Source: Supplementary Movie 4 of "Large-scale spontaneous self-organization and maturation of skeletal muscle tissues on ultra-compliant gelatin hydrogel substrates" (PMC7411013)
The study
The authors grow C2C12 mouse myoblasts on flat, unpatterned gelatin hydrogels cross-linked with transglutaminase, let them differentiate into myotubes, and compare gels of different stiffness with ordinary culture plastic for myotube alignment, length and maturity.

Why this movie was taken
It is part of the assessment of functional maturity in long-term cultures. It shows myotubes on the soft gel (2.5% w/v gelatin, 10 U/ml transglutaminase, Young's modulus about 1 kPa) at day 14 of differentiation; the companion movies show day 12 cultures on soft, medium and hard gels. The view is a single greyscale panel, apparently transmitted light (the paper calls its related live images bright field), with no fluorescent marker. No electrical or drug stimulation is mentioned. Scale bar 1000 µm. The frame interval and playback speed are not stated, and no clock is printed. The file has 106 frames, about 65 of them distinct.

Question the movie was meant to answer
Do the myotubes in this culture show any movement, and if so, where in the field, in what direction, with what time course, and together or separately?

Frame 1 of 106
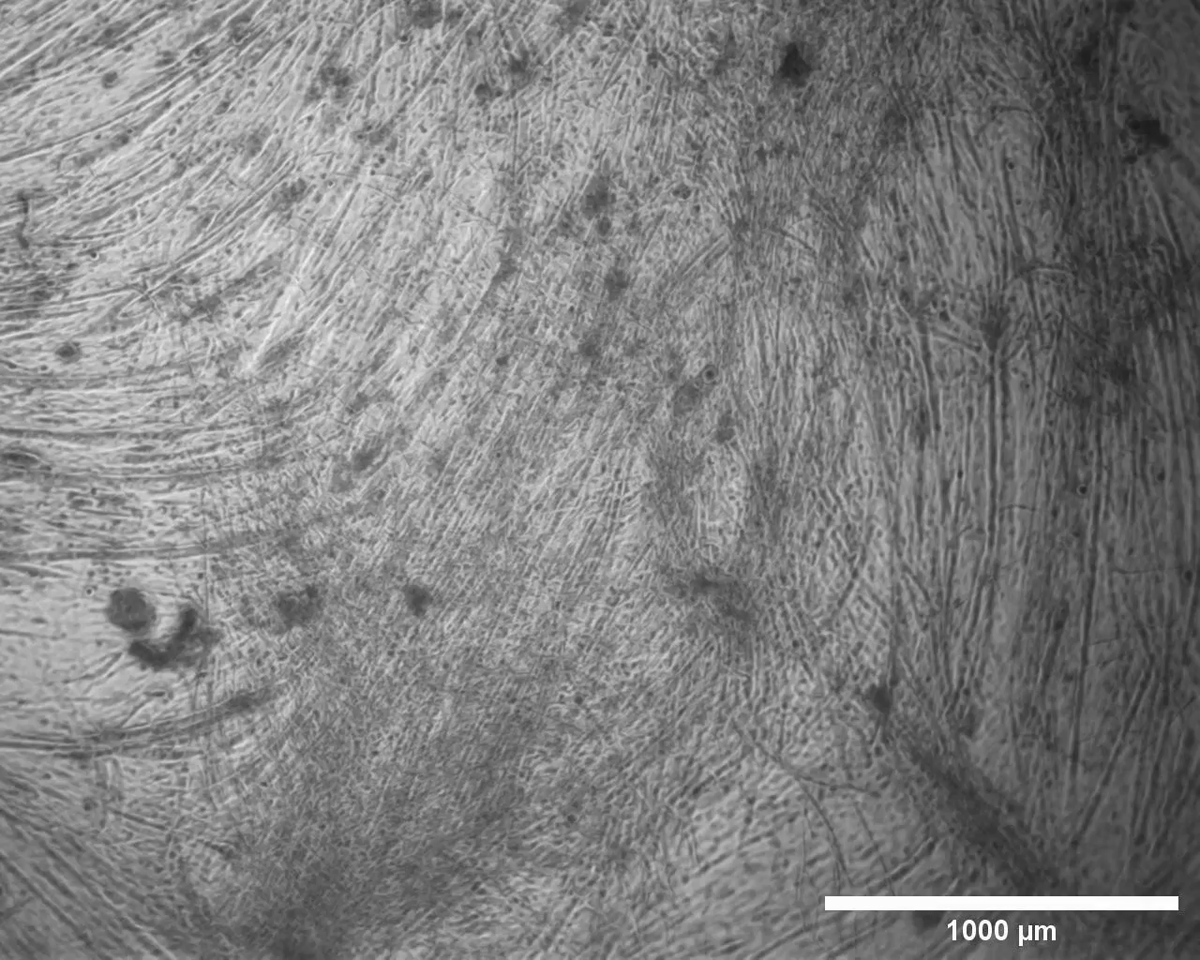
C2C12 myoblasts have withdrawn from the cell cycle and fused into multinucleated myotubes, and by day 14 they form a dense sheet over the soft gelatin gel. Long, thin, nearly parallel myotubes make up local domains a millimetre or so across: one sweeps in an arc on one flank, another runs straight along the opposite flank, and they meet in a crowded, less ordered middle. With no pattern in the gel, this order probably arises as elongated cells align with their neighbours before fusing. The dark clumps are probably piled-up or dead cells, and the darker bands thicker, multilayered tissue.

In a mature myotube, depolarisation releases calcium from the sarcoplasmic reticulum; calcium binds troponin, and myosin pulls on actin in the sarcomeres, shortening the cell along its axis. Cultured myotubes can also fire spontaneously. A gel of about 1 kPa should yield to that pull, so twitches could displace neighbouring tissue and the myotubes may stay attached for longer than on plastic.

The movie therefore tests whether these cells have a working contractile apparatus without applied stimulation. Now the sheet is confluent, aligned and still attached, but sarcomeres cannot be resolved at this magnification, and one frame cannot show whether any myotube is contracting or at rest.

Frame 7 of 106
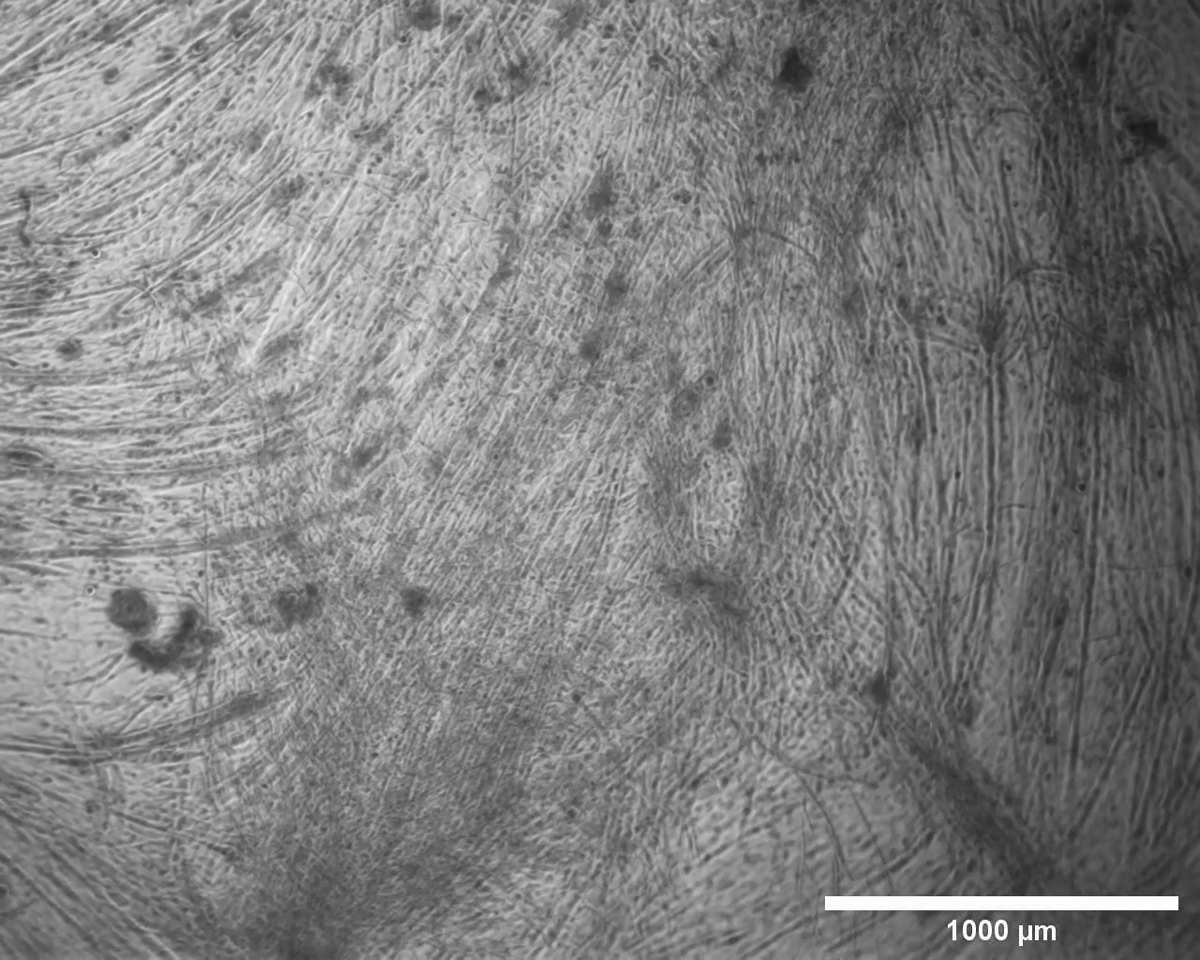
The sheet finishes relaxing, then pulls abruptly, most simply a spontaneous twitch. From frame 1 to about frame 4 the small clumps of the upper middle rise by some 5–10 µm and the dark patch slides about 6 µm away from the arc, in ever smaller steps. The movie therefore probably opens on the tail of an earlier contraction rather than on full rest.

By frame 6 most of the pull is already made: the dark knot at the end of the thick diagonal band has risen nearly 30 µm, the upper clumps have dropped almost 20 µm and the dark patch has slid about 17 µm toward the arc. The clumps drop a little further in frame 7. Tissue between knot and clumps has shortened, roughly along the straight domain's axis. The arc joins mainly in frame 7, its myotubes moving 12–14 µm away from the diagonal band and the large clumps beside it 5–7 µm, opposite to the upper clumps. Such opposed motion rules out stage drift. The arc's late start is less sure, since it is blurred in frame 6.

Many myotubes probably contract almost together, but passive neighbours would also be dragged through their attachments and the compliant gel. Calcium release and actomyosin pulling are inferred, and without a frame interval the speed is unknown.

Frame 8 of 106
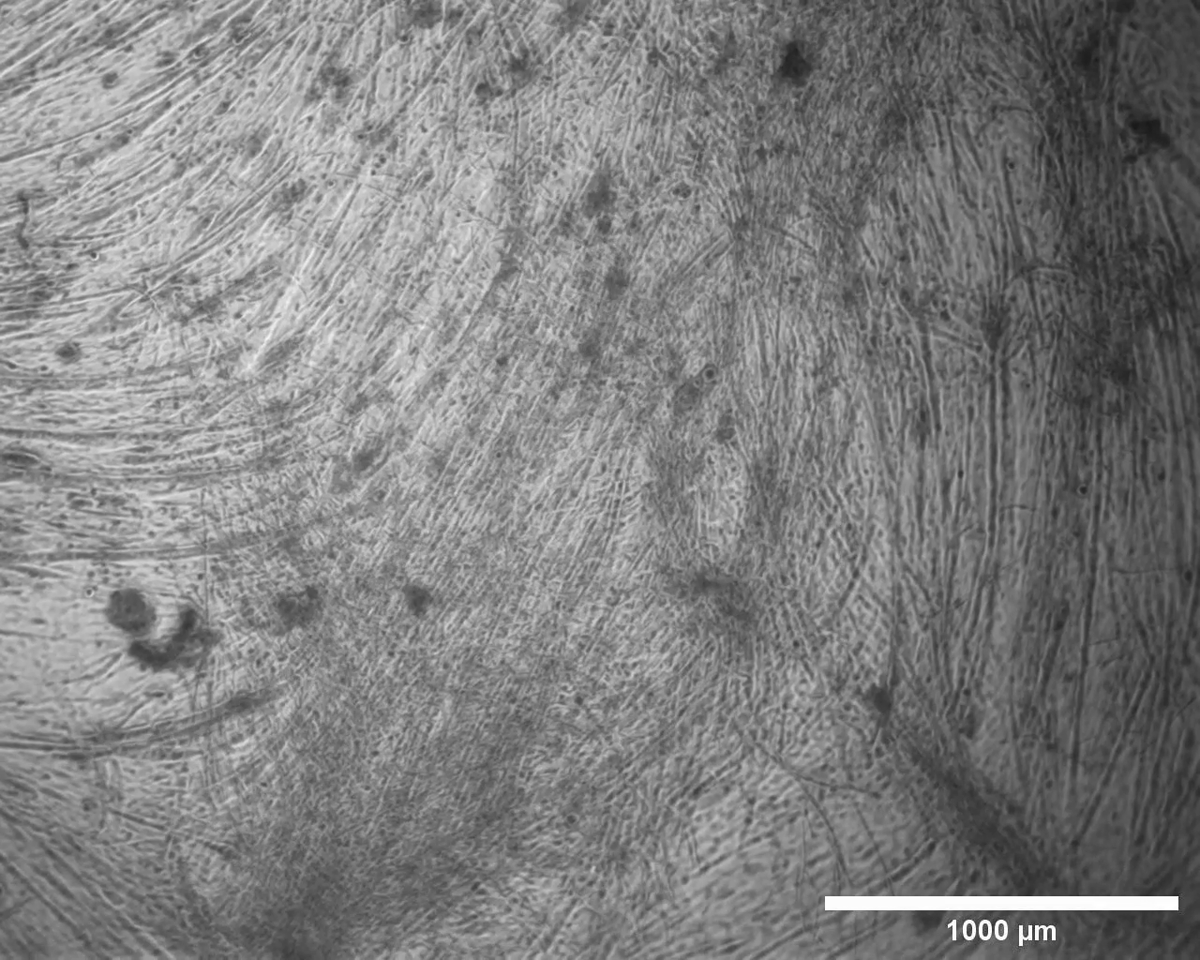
The sheet is relaxing. Between these frames the crowded middle lengthens again along the straight domain's axis: the small clumps in its upper part move back up by 12–18 µm, while the knot at the end of the thick diagonal band drops by about 25 µm. The knot has undone about 90% of its rise and the clumps mostly about two thirds or more of their drop. The dark patch also slides roughly 15 µm toward the straight domain, so the pull had a sideways component toward the arc. The arc's myotubes settle back by 8–9 µm, though the large clumps beside them hardly move in this step.

This quick reversal fits a brief twitch rather than sustained contracture or cells crawling. Probably calcium is pumped back into the sarcoplasmic reticulum, myosin lets go, and the stretched gel and neighbouring tissue recoil elastically. The upper clumps are still 5–10 µm short of rest, about where they were in frame 1, so that opening frame probably caught a similar late phase of relaxation. The tissue moves as a connected unit, so which myotubes generated the force remains uncertain. Whether the twitch repeats is not yet known.

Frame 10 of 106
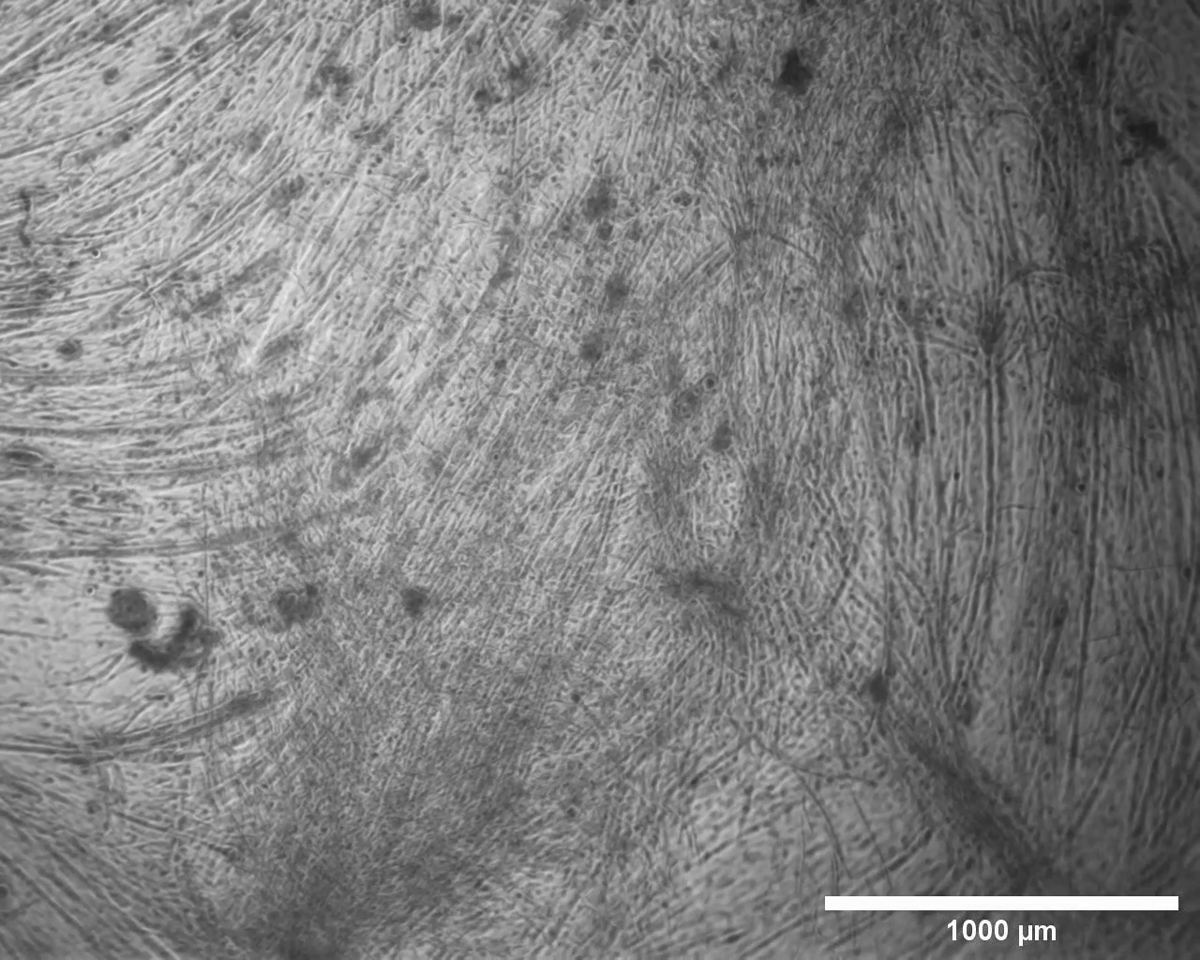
The sheet pulls again before it has fully relaxed, so the first twitch was not a one-off. By frame 9 the knot at the end of the thick diagonal band has made most of its rise, while the upper clumps of the crowded middle have made only about half of their drop. By frame 10 the knot has risen about 30 µm, the upper clumps have dropped 15–25 µm, and the dark patch has slid almost 20 µm toward the arc. The far edge of the straight domain moves inward by about 10 µm. The arc's myotubes move about 8 µm away from the diagonal band, with little movement of the large clumps beside them.

These directions repeat the first pull, suggesting that the same group of myotubes, or at least the same attachments, channels the force. Most landmarks end slightly further from rest than in the first twitch. Probably a second round of firing released calcium while some shortening remained, so the two twitches partly added. All regions shift within a frame or two, so activity looks collective, but this sampling cannot separate synchronous firing from a fast spread or passive dragging. Two pulls do not yet establish a regular rhythm.

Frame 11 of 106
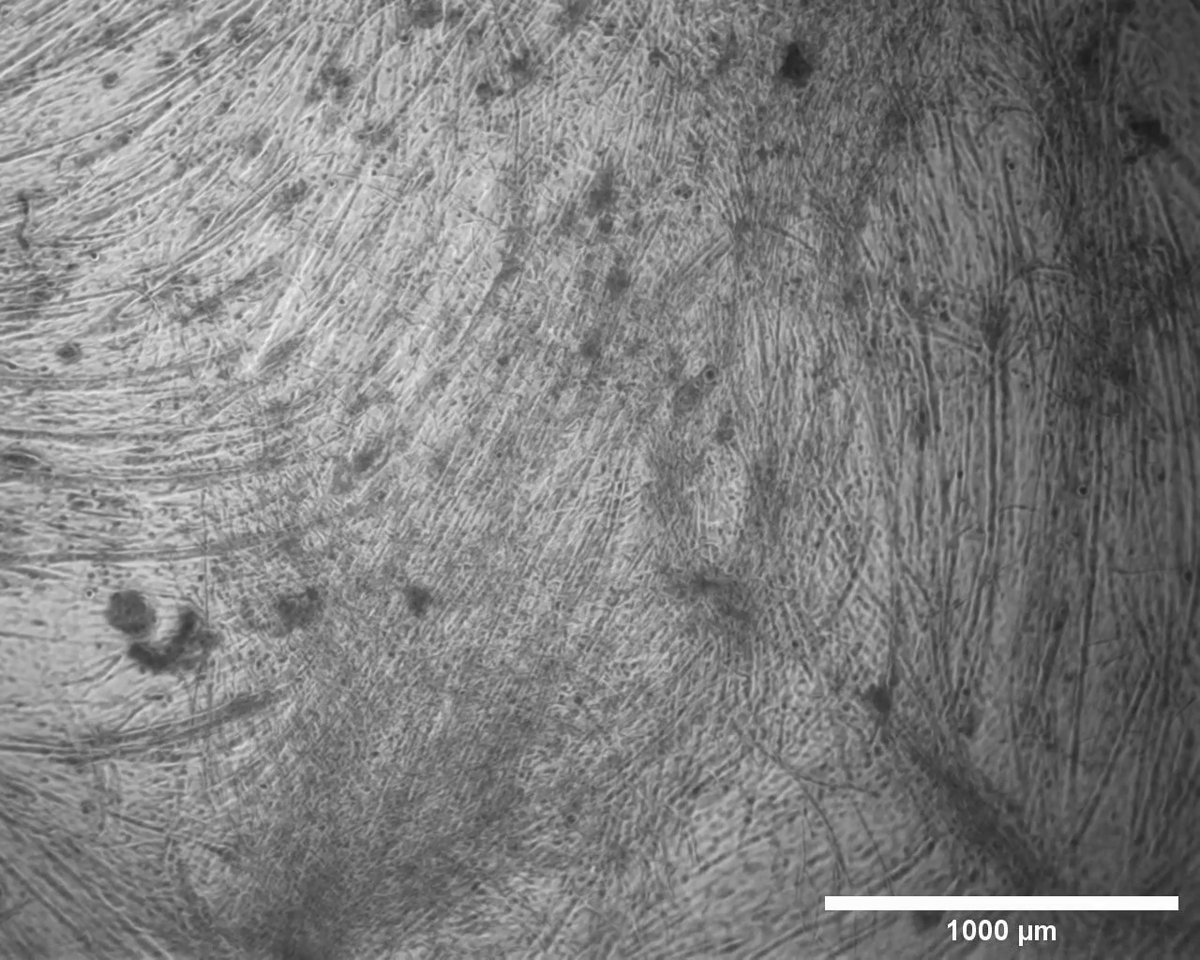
The sheet relaxes for a second time, so contraction and release now form a repeated cycle. The crowded middle lengthens again along the straight domain's axis: its upper clumps move back up by about 20 µm, while the knot at the end of the thick diagonal band drops by about 30 µm. The dark patch shifts about 15 µm back toward the straight domain, and that domain's far edge moves outward by about 9 µm. The arc also returns, its myotubes moving about 10 µm toward the diagonal band and the large clumps beside it 6–8 µm.

Most of the second pull is undone within one frame step, much like the first. The myotubes can therefore probably clear calcium and detach their cross-bridges between these twitches, rather than building toward a sustained, tetanus-like contraction. The opposing movements retrace the pull's paths, consistent with elastic recoil through intact attachments to gel and neighbours. Without a frame interval, frame counts cannot give the twitch duration in seconds, and the force-generating myotubes remain unidentified.

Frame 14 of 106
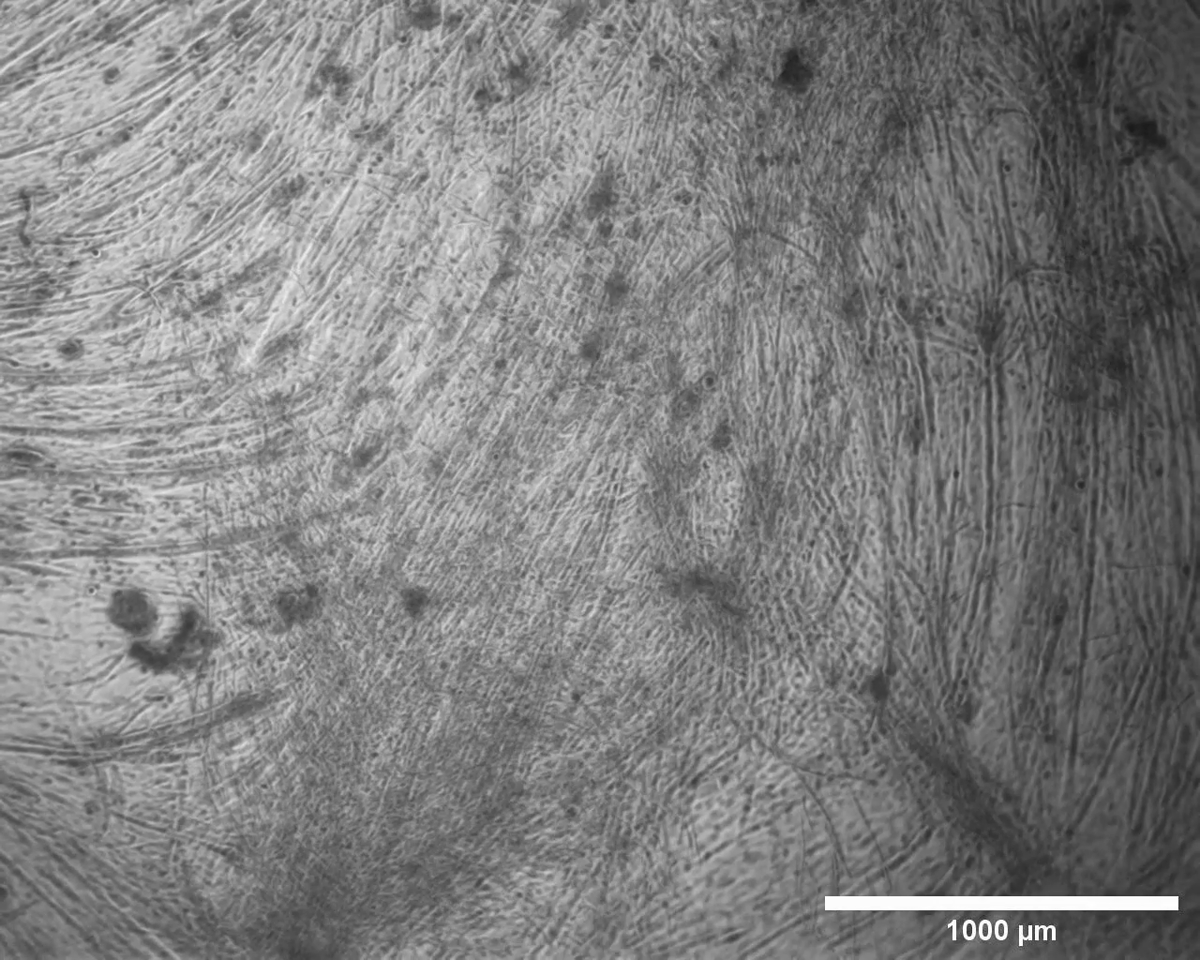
The sheet finishes relaxing, rests briefly, then twitches a third time. By frame 12 the knot at the end of the thick diagonal band moves only about 6 µm more, mostly sideways away from the arc, while the upper clumps of the crowded middle rise a last 7 µm or so. The second relaxation therefore had a small tail after its large first step, which could reflect slow cross-bridge detachment or viscous drag in the gel and tissue. The sheet holds nearly still into frame 13.

By frame 14 the myotube sheet is shortened again: the knot has risen about 35 µm, the upper clumps have dropped 20–25 µm, and the dark patch has slid about 20 µm toward the arc. The arc's myotubes move about 12 µm away from the diagonal band, and the large clumps beside them about 5 µm. The matching directions and similar size favour the same connected myotubes contracting again, probably after another spontaneous depolarisation and calcium release. Unlike the second pull, this one follows a visible rest, hinting at irregular firing.

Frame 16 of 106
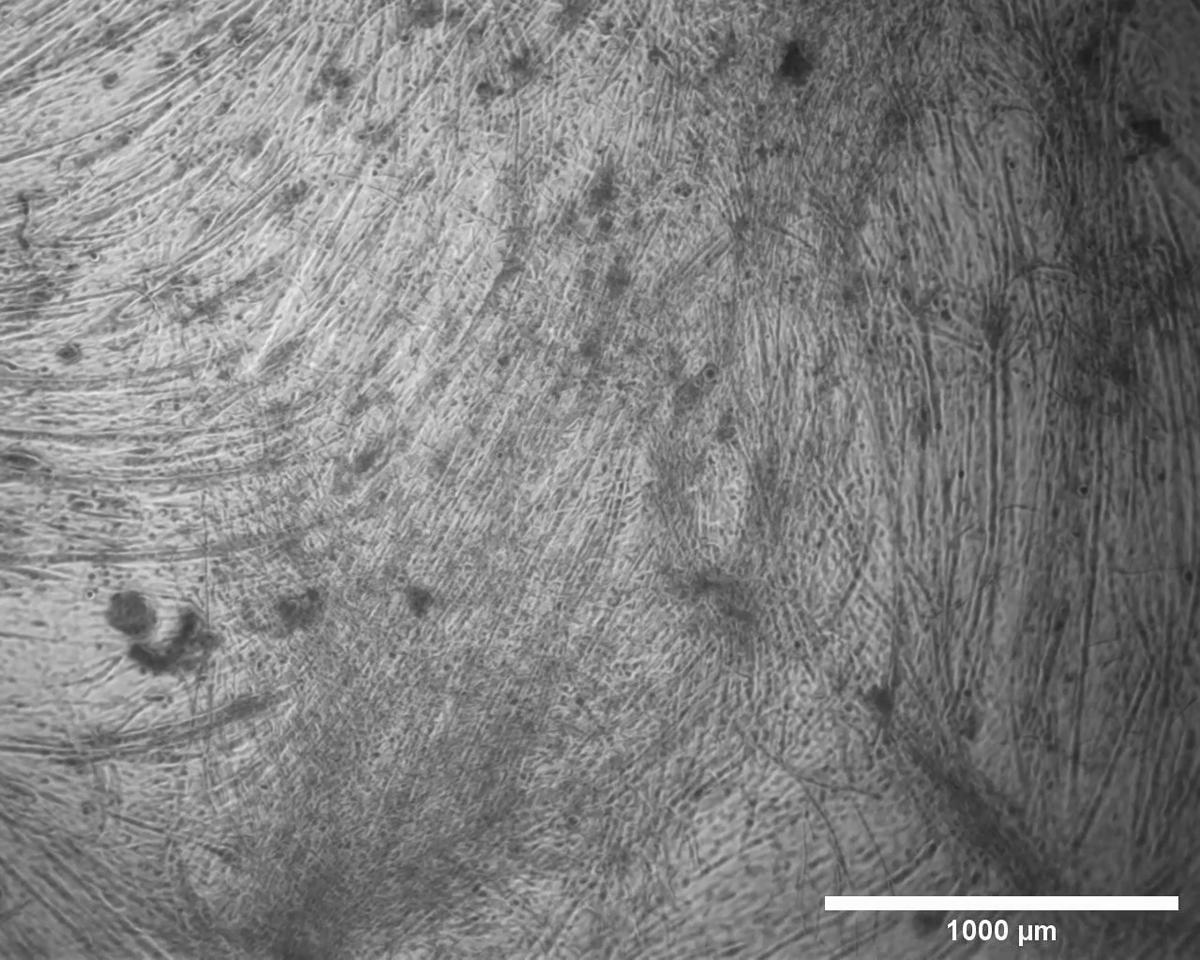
The sheet relaxes from its third twitch, again recovering about as much as it had shortened. The knot at the end of the thick diagonal band drops roughly 35 µm, the dark clump at the top of the crowded middle moves back up by about 20 µm, and the dark patch slides some 20 µm toward the straight domain. The arc returns too: its myotubes move about 12 µm and the large clumps beside them 6–8 µm toward the diagonal band.

This release is spread over two frame steps. By frame 15 the knot has lost more than half of its rise, the upper clumps and the patch about 40% of theirs, and the arc only about a third. In the first two cycles, most recovery came in one step. The myotubes may be relaxing more slowly, with calcium removal or cross-bridge detachment staggered among them, but sampling at a different phase could produce the same spread. Near-complete recovery after three twitches suggests that attachments to the elastic gel and neighbours are holding, with little lasting contracture or slippage.

